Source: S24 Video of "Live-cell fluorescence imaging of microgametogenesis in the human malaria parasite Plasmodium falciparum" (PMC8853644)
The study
The authors develop live fluorescence imaging of male gametocytes (strain NF54, cultured in human red blood cells) after activation, when they may form male gametes, and use it to examine the effects of drugs.

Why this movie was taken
It is one of the drug-treatment movies. The gametocyte was treated with 10 µM ML10, an inhibitor of the parasite's cGMP-dependent protein kinase (PKG), for 3 h at 37 °C, then activated in ookinete medium at room temperature. Magenta is SiR-tubulin (microtubules), green is WGA-488 (host red blood cell membrane), blue is Vybrant DyeCycle Violet (DNA). Main view: 3D sectioned view in a white bounding box with X, Y, Z axes; inset, bottom right: maximum intensity projection (MIP) of the same data. Widefield, 100x, z-steps of 0.2 µm, deconvolved. No clock or scale bar is visible; the time after activation and frame interval are not stated for this movie.

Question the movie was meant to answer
Under ML10, what happens, if anything, to cell shape, tubulin, DNA and the host red cell membrane over the recording?

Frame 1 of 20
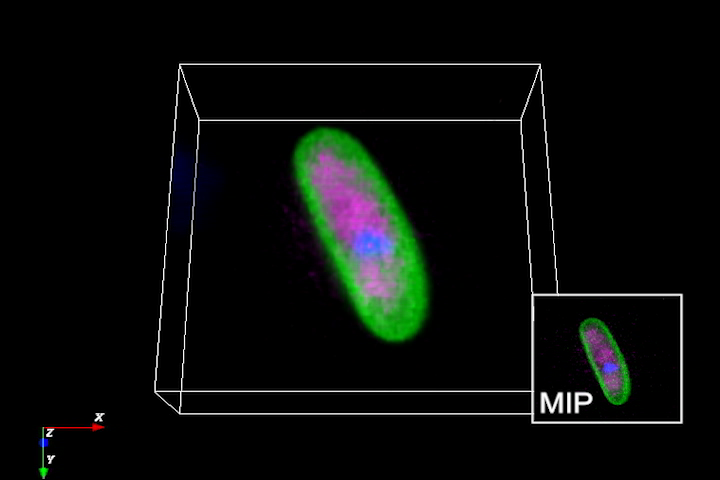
This is a mature *Plasmodium falciparum* gametocyte, a sexual-stage parasite paused inside a human red blood cell until a mosquito takes it up. The study treats it as male, although nothing in this view confirms its sex. In other work, a temperature drop and mosquito factors such as xanthurenic acid raise cGMP and activate PKG. PKG starts rounding up, which a calcium chelator did not prevent, and probably acts upstream of the calcium release that engages CDPK4 (PMC3484397). Within about 20 minutes a male rounds up, replicates its genome three times, assembles eight axonemes, breaks out of its host cell and releases flagellated gametes. ML10 blocks PKG near the top of this cascade, so the movie tests which of these steps can still occur without it.

At this point the parasite still has its resting form. The cell is elongated with blunt ends, about 2.5 times as long as wide, and WGA traces an unbroken host membrane drawn closely around it, so neither rounding nor egress has happened. The DNA sits in one small, compact spot off the cell's midpoint, consistent with an unreplicated nucleus, though a single image cannot measure DNA content. SiR-tubulin labels a broad, patchy band along the long axis, with no resolved spindle or coiled axonemes. Some of that label is probably residual cortical microtubules, whose network is progressively dismantled as gametocytes reach this blunt-ended stage (PMC8789139), or unresolved background. This early form alone cannot show a block, since an untreated cell could look similar just after activation.

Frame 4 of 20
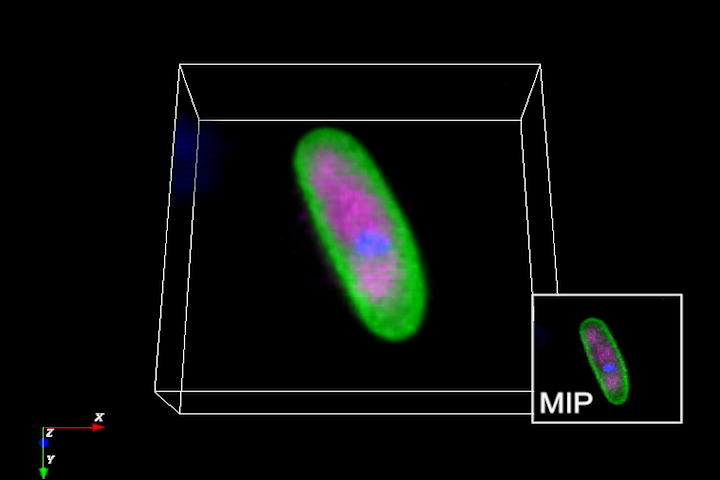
The gametocyte has not visibly advanced over these frames. It keeps its elongated, blunt-ended form, and the WGA-labelled host membrane still encloses it without a gap, so neither rounding nor egress has begun. The DNA remains one compact spot in the same place, with no spreading or lobing to suggest that the nucleus is enlarging through replication. SiR-tubulin still fills the long axis as a diffuse band. It looks a little smoother than before, but no spindle focus or axoneme bundle has emerged, and a shift this small is within what imaging noise could produce.

This stasis fits a parasite whose activation signal is stopped at PKG, probably before enough calcium is released to engage CDPK4 and the steps that follow it. With the frame interval unknown, however, it could equally be a cell that has not yet responded, or one that would never have activated.

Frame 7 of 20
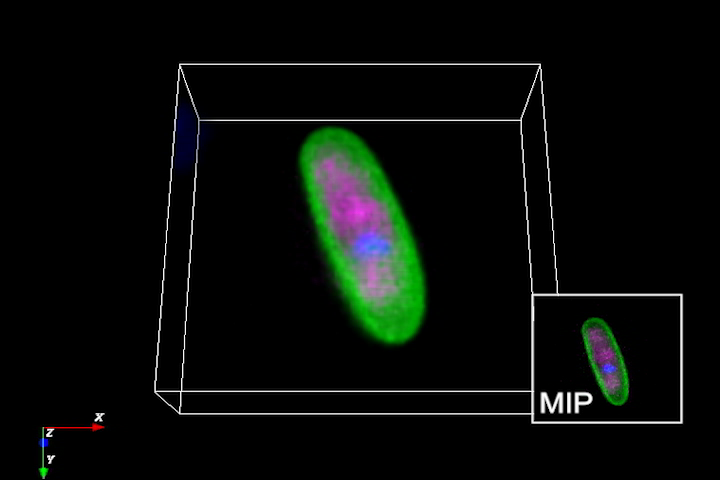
The gametocyte remains in its resting state, still elongated and sealed within an unbroken WGA-labelled host membrane. It has turned about 3° in the plane of view without changing length or width, which is a drift of the whole cell and not a response. Its DNA keeps the same compact form and position, so nothing suggests that the nucleus is expanding to replicate its genome.

The tubulin shows the only possible change: SiR-tubulin stands out more clearly in a patch beside the DNA, toward the longer end of the cell, about 1.4 times as bright as the label farther along that end. A fainter version of this patch was already there at both earlier time points, at about 1.25 times, so it is unlikely to be random noise. In activating males described in other work, the microtubule-organising centre beside the nucleus gives rise to spindle poles and basal bodies, from which axonemes grow. A sharpening focus here could hint at that step, but this patch is broad and blurred and sends out no fibres. It is more likely an uneven distribution of tubulin or existing microtubules, and would need to sharpen to count as assembly. Shape, DNA and host membrane stay unchanged together, which fits a block upstream of all three responses, as expected if PKG is inhibited.

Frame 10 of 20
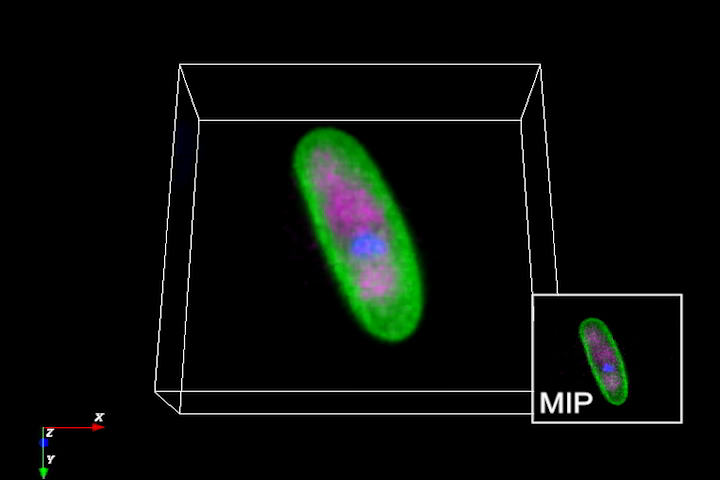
The gametocyte still shows no response to activation, and its one hint of microtubule assembly has not developed. The tubulin patch beside the DNA has dimmed but remains in the same place, still about 1.35 times as bright as the label farther along the cell. An organising centre that was nucleating a spindle or axonemes should become sharper and brighter; a patch that stays broad and merely fades looks more like an uneven, unused distribution of tubulin or existing microtubules. SiR-tubulin lies as two diffuse areas on either side of the nucleus, with no fibres running between or around them; the darker gap is probably just the nucleus excluding cytoplasmic tubulin.

The DNA looks faintly two-lobed, but the dip between the lobes is shallow, a similar dip could be found at earlier time points, and the projection shows no separation, so this is not evidence of replication or division. The spot has not enlarged and is, if anything, slightly smaller than at the start. The cell keeps its elongated form inside an unbroken WGA-labelled host membrane. Halfway through the recording, the cytoskeleton, genome and host cell all remain at rest, as expected if PKG inhibition stops the signal before these pathways diverge.

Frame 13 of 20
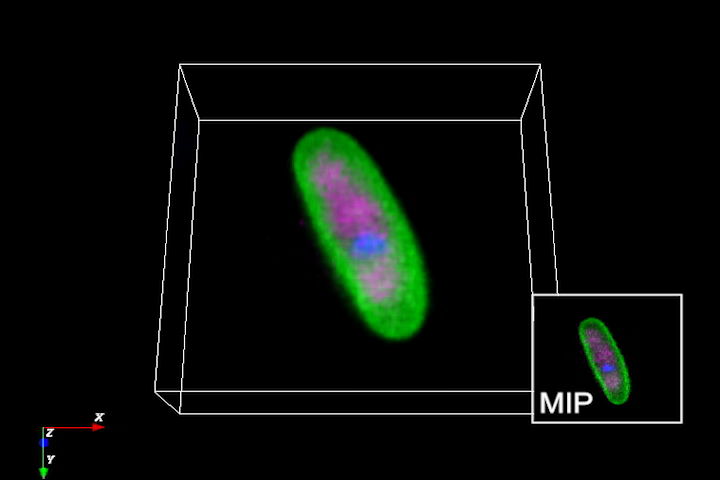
The gametocyte remains arrested in its resting form, and the faint two-lobed look of its DNA has gone. The nucleus is again a single compact spot in the same place, so that shape was not a first division. Its DNA-dye signal is now about a quarter lower than at the start. That is the opposite of what replication would be expected to produce and probably reflects dye fading. SiR-tubulin still forms two diffuse areas on either side of the nucleus, dimmer than at any earlier time point, with no spindle or axonemes.

The whole cell has turned about 2° in the plane of view, but its length, width and end shapes are unchanged, so this is passive drift. Rounding would shorten and widen the cell, and neither has begun. The WGA-labelled host membrane is still unbroken, with no sign of egress.

In other work, ML10 itself stopped mature gametocytes from rounding up, whereas most parasites carrying an inhibitor-resistant PKG still rounded (PMC5585294). The continued elongated shape here fits that requirement, although one cell without an untreated control cannot show that ML10 caused the arrest.

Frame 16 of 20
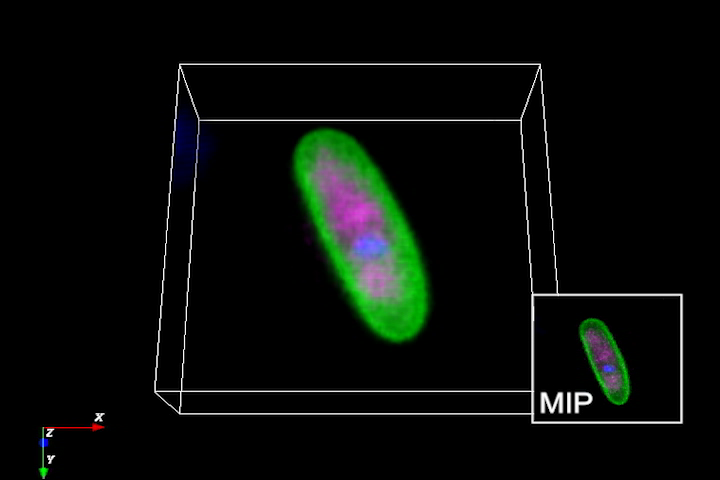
The gametocyte stays arrested, with no rounding, genome replication or egress. Cell length and width are within a few per cent of their starting values, and the WGA-labelled host membrane is still continuous. The DNA remains one small spot whose dye signal has kept falling while WGA has held steady; fading of the DNA dye is the likeliest reason, though slight compaction of the nucleus cannot be excluded. The faint DNA-dye haze at the edge of the volume, which had disappeared at the previous time point, has returned. It is separate from this intact cell, probably out-of-focus material nearby, and is not DNA released from it.

SiR-tubulin is again more prominent beside the nucleus, in the patch that has been present at every time point so far. A patch that keeps its position while its contrast fluctuates is probably a real but uneven store of tubulin or microtubules. It still has no sharp focus or fibres, so it does not show spindle or axoneme assembly. In other work, bright α-tubulin II staining was used to pick out male gametocytes (PMC10584170); if this cell holds such a store, it appears unused, as expected if PKG signalling is blocked.

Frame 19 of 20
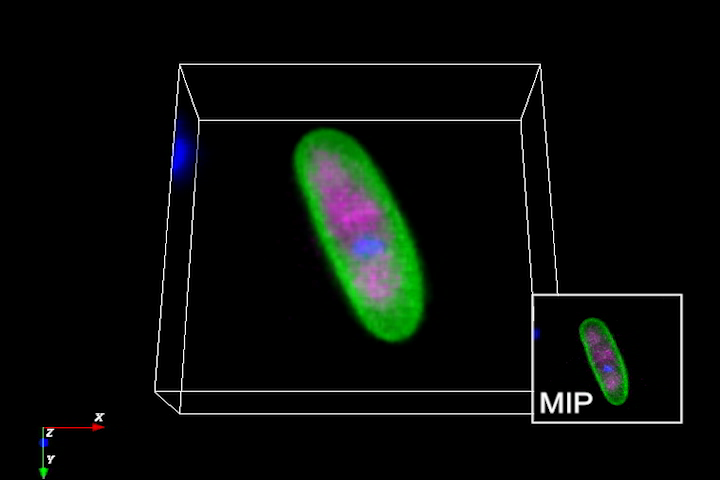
The gametocyte nears the end of the recording without having entered gametogenesis: it keeps its elongated form, one compact DNA spot and an unbroken WGA-labelled host membrane. The cell has turned back slightly without any change in length, so its small movements throughout were drift and not rounding. The DNA spot now covers about a third less area than at the start. Replication should enlarge or brighten a nucleus, so this argues against it; dye fading is the probable cause, with compaction a less likely alternative.

SiR-tubulin stays stronger on the same side of the nucleus, with much the same contrast and breadth as at the previous time point. This suits an uneven store of tubulin or microtubules better than an organising centre building spindle or axonemes, which should sharpen with time.

The DNA-dye signal at the volume's edge is now brighter and more compact, also appearing in the projection, so it is probably a neighbouring cell or debris drifting into view.

The joint failure of shape change, replication, axoneme assembly and egress fits a block at PKG, upstream of all four. The intact membrane argues against lysis, but this cell alone cannot separate drug arrest from a gametocyte that was unable to activate.

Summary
A mature gametocyte, treated in the study as male, waits inside its red blood cell until mosquito cues raise cGMP and activate PKG. In other work, PKG starts rounding up, apparently without needing calcium, and lies upstream of the calcium signals that lead to three rounds of genome replication, assembly of eight axonemes and exflagellation (PMC3484397, PMC3942320). This ML10-treated parasite visibly did none of these. The 20 frames hold only seven distinct time points, each repeated, and no clock is shown. From frame 1 to frame 19 the cell kept its length to within about 1% and its length-to-width ratio near 2.5, inside an unbroken WGA-labelled host membrane. It turned by only a few degrees, probably drift. Its DNA stayed one spot off the midpoint, and the spot shrank by about a third as its dye signal fell, probably through fading; it never grew or divided. SiR-tubulin stayed diffuse along the long axis. A broad patch beside the nucleus was present throughout, clearest at frames 7 and 16, and never formed a spindle or axonemes. The common failure fits a block upstream of all four responses.

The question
Under ML10, this gametocyte showed no rounding, replication, microtubule assembly or loss of host membrane. Frames 1, 10 and 19 show this best. The study's untreated movies show what was absent: tubulin condensing from a small organising centre into a bright spindle and then axonemes as the labelled cell becomes rounder, and host membrane perforation. The study's other ML10 movie also shows diffuse tubulin without spindle or axonemes, though its host membrane surrounds the parasite more loosely and its larger DNA-dye masses are harder to assign. The movie answers the descriptive question clearly for this cell. It answers only partly whether ML10 caused the arrest: the duration is unknown and the parasite could have been unable to activate. Other work supports the drug. ML10 stopped gametocytes rounding up unless they carried an inhibitor-resistant PKG (PMC5585294), and ML10 added at induction left most males looking unactivated (PMC10584170). The 10 µM used here is far above the 41 nM that halved transmission intensity (PMC5585294), so secondary targets could contribute. DNA dye brightness is not a measure of genome copy number, so slight synthesis cannot be excluded.

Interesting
First, tubulin is stronger on the long-end side of the nucleus at every time point. This could be a store near the organising centre, or simply thicker cytoplasm there. In the untreated tubulin movie the organising centre appears as a much smaller, sharper focus even while the cell is still elongated. Confidence that the patch is real is good, but confidence in its identity is low; expansion microscopy with centrin and tubulin labelling in ML10-treated cells would distinguish the options and help confirm the cell's sex.

Second, tubulin label fades before both cell ends, leaving WGA-rich caps throughout. These may be parasite poles beyond the reach of the microtubules, as seen in stage IV gametocytes where actin marks the ends (PMC8789139), or host cytoplasm and membrane beyond the parasite, or a product of the sectioned rendering. The pattern is consistent, but its meaning is uncertain; adding a parasite plasma membrane marker and a parasitophorous vacuole marker would locate the boundaries.

Third, the cell looks stably arrested, with an intact membrane and compact DNA, so the parasite may remain viable. Confidence is moderate for stability but low for viability. Washing out ML10 and reactivating would test reversibility, alongside a mitochondrial potential dye. Imaging parasites with ML10-resistant PKG live at this same dose would test whether replication and axoneme assembly, as well as rounding, are rescued.

